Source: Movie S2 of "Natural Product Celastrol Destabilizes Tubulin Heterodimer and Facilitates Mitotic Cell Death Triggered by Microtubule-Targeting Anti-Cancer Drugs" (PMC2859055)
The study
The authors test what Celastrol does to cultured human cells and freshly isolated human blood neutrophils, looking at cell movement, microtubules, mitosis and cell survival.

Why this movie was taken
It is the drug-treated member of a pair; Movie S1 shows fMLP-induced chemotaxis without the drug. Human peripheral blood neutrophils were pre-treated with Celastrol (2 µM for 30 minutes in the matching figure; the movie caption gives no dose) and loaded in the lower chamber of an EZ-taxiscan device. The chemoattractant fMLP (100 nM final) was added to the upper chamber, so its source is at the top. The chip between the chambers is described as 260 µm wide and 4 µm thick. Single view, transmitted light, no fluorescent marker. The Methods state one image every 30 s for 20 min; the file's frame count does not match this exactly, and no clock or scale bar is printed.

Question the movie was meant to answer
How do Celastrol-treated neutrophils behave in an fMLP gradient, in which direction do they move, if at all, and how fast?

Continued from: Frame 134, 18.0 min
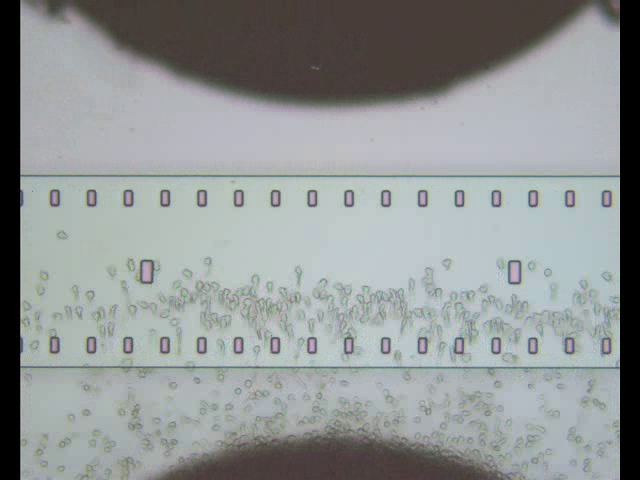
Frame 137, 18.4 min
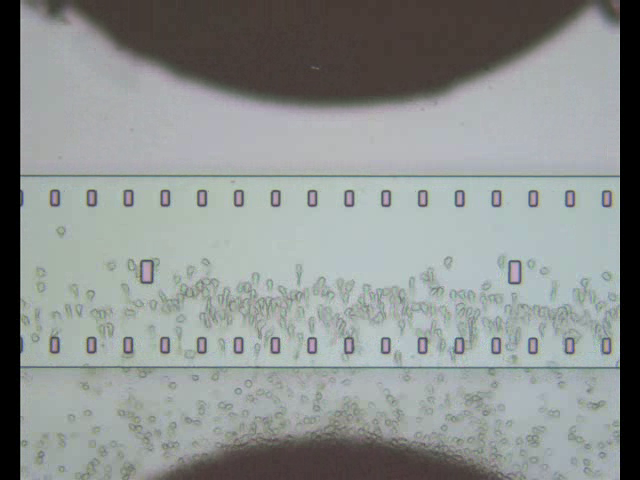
The treated neutrophils hold their usual slow, uneven pace in this half minute. The left-hand leader gains about 5–6 µm, reaching roughly 185 µm, and rounds up, while a cell just left of the left-hand large post climbs about 8 µm and the one hugging its right side about 5 µm. The upper cell of the loose pair right of centre, recently 14 µm in one interval, gains only about 2–3 µm, and the cell stalled against the post's left side still does not move. Fast spells therefore end in some cells while others continue, probably as protrusion, grip or rear release fails locally, though a single recorded step is weak evidence on speed.

The compact round cell right of the right-hand large post again moves mainly sideways, about 6 µm against 3 µm up-gradient, continuing its diagonal path. Below the loose pair, a tight column of cells loosens and tilts without clear net advance. No leader clearly reverses, so direction sensing probably persists.

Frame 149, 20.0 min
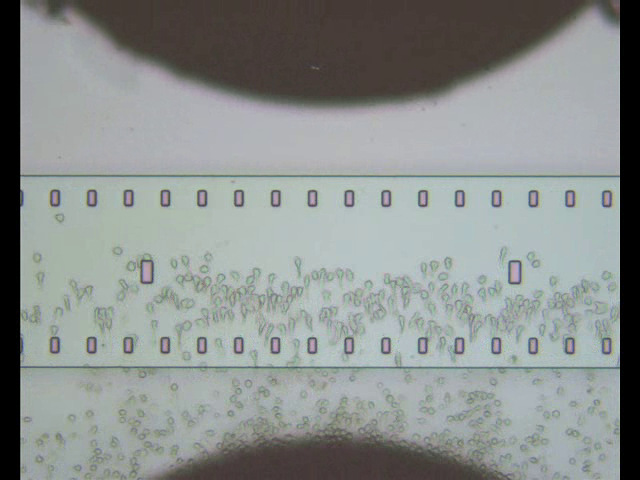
The treated neutrophils keep climbing the fMLP gradient, with the same uneven stops and starts. The left-hand leader gains about 19 µm (roughly 12 µm/min), reaching just over 200 µm, and a cell left of the left-hand large post climbs about as far. Yet the nearest cell on that post's left still makes no headway, and the upper cell of the loose pair right of centre stalls while cells from the column below separate and nearly draw level. Beside the right-hand large post, the compact round cell climbs about 10 µm while moving similarly far sideways. Tapering followers remain aligned with the gradient.

After 20 minutes, most front cells lie roughly 115–160 µm in, averaging about 5–7 µm/min: directed but slow. In the untreated companion movie, the front advances at about 10 µm/min and reaches the far posts by now, and its cells stay compact. Celastrol therefore probably slows these cells without abolishing guidance, although this is one movie of each kind with different crowding. The stretched, tailed shapes point to rear release as one weak step; whether microtubules, actin, adhesion or signalling lies behind it cannot be seen.

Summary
Neutrophils detect fMLP through FPR1, a Gi-coupled receptor. In untreated cells, this directs actin assembly to the up-gradient front and myosin contraction to the rear. The movie shows only the resulting behaviour. At 0 min, Celastrol-treated cells crowd the entrance, and by 3 min many inside the gap have elongated along the gradient and advance at about 10 µm/min. From about 4.5 to 8 min, most of the front slows to 3–6 µm/min, with compact leaders and stretched followers. From about 10 to 20 min, cells stop and restart individually while the band loosens, and many followers keep a broad front and tapering rear. By 20 min most front cells lie about 115–160 µm into the 260 µm path, and one leader has passed 200 µm. Three front cells fall back about 10 µm or more (near 11–12, 12–13.5 and 15–16.5 min), then climb again. Direction sensing and polarity therefore probably remain functional; sustained propulsion is weaker.

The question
Celastrol-treated neutrophils migrate toward the fMLP source. The front averages roughly 5–7 µm/min over 20 minutes, and the trailing bulk is slower, about 3–4 µm/min. Individual cells range from stalled to about 15 µm/min, with brief sideways movement and rare reversals. The frames at 0, 8.1, 12.2, 15.0 and 20.0 min show steady advance; the emptying strip behind elongated cells and the stationary chamber cells argue against flow. In the untreated companion movie the front moves at about 10 µm/min and reaches the far posts by 20 min, so treated cells go in the same direction at roughly half the speed. Early on the two packed rows advance alike; they diverge after about 4 min. With one movie of each kind and denser crowding here, Celastrol is the likely cause, not a proven one. Whether microtubules, actin, adhesion or signalling is involved is not shown.

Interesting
First, treated followers are stretched and tapered along the gradient: about half of those that could be measured late in the movie are clearly elongated, against under a fifth of untreated followers, which stay compact like leaders in both movies. Slow rear contraction or release could both stretch and slow a cell, as in neutrophils with a uropod retraction defect (PMC9630475). Crowding is an alternative. The difference is fairly sure, the cause speculative. Matching cell density and imaging myosin II, RhoA activity and microtubules, with a ROCK inhibitor, would test this.

Second, one leader in the sparse far-left region averages about 12 µm/min from 8.1 to 20 min, roughly double its neighbours and close to the untreated pace. Low crowding or weaker drug sensitivity may explain it. Confidence is moderate, since it is one cell. Long single-cell tracks at several loading densities would help.

Third, many chamber cells stay round and never enter, even at 20 min, but many also remain in the untreated movie. The cause is therefore probably not the drug alone; weak fMLP or lack of a confining surface is likelier. A fluorescent gradient tracer and uniform fMLP with calcium imaging would discriminate.

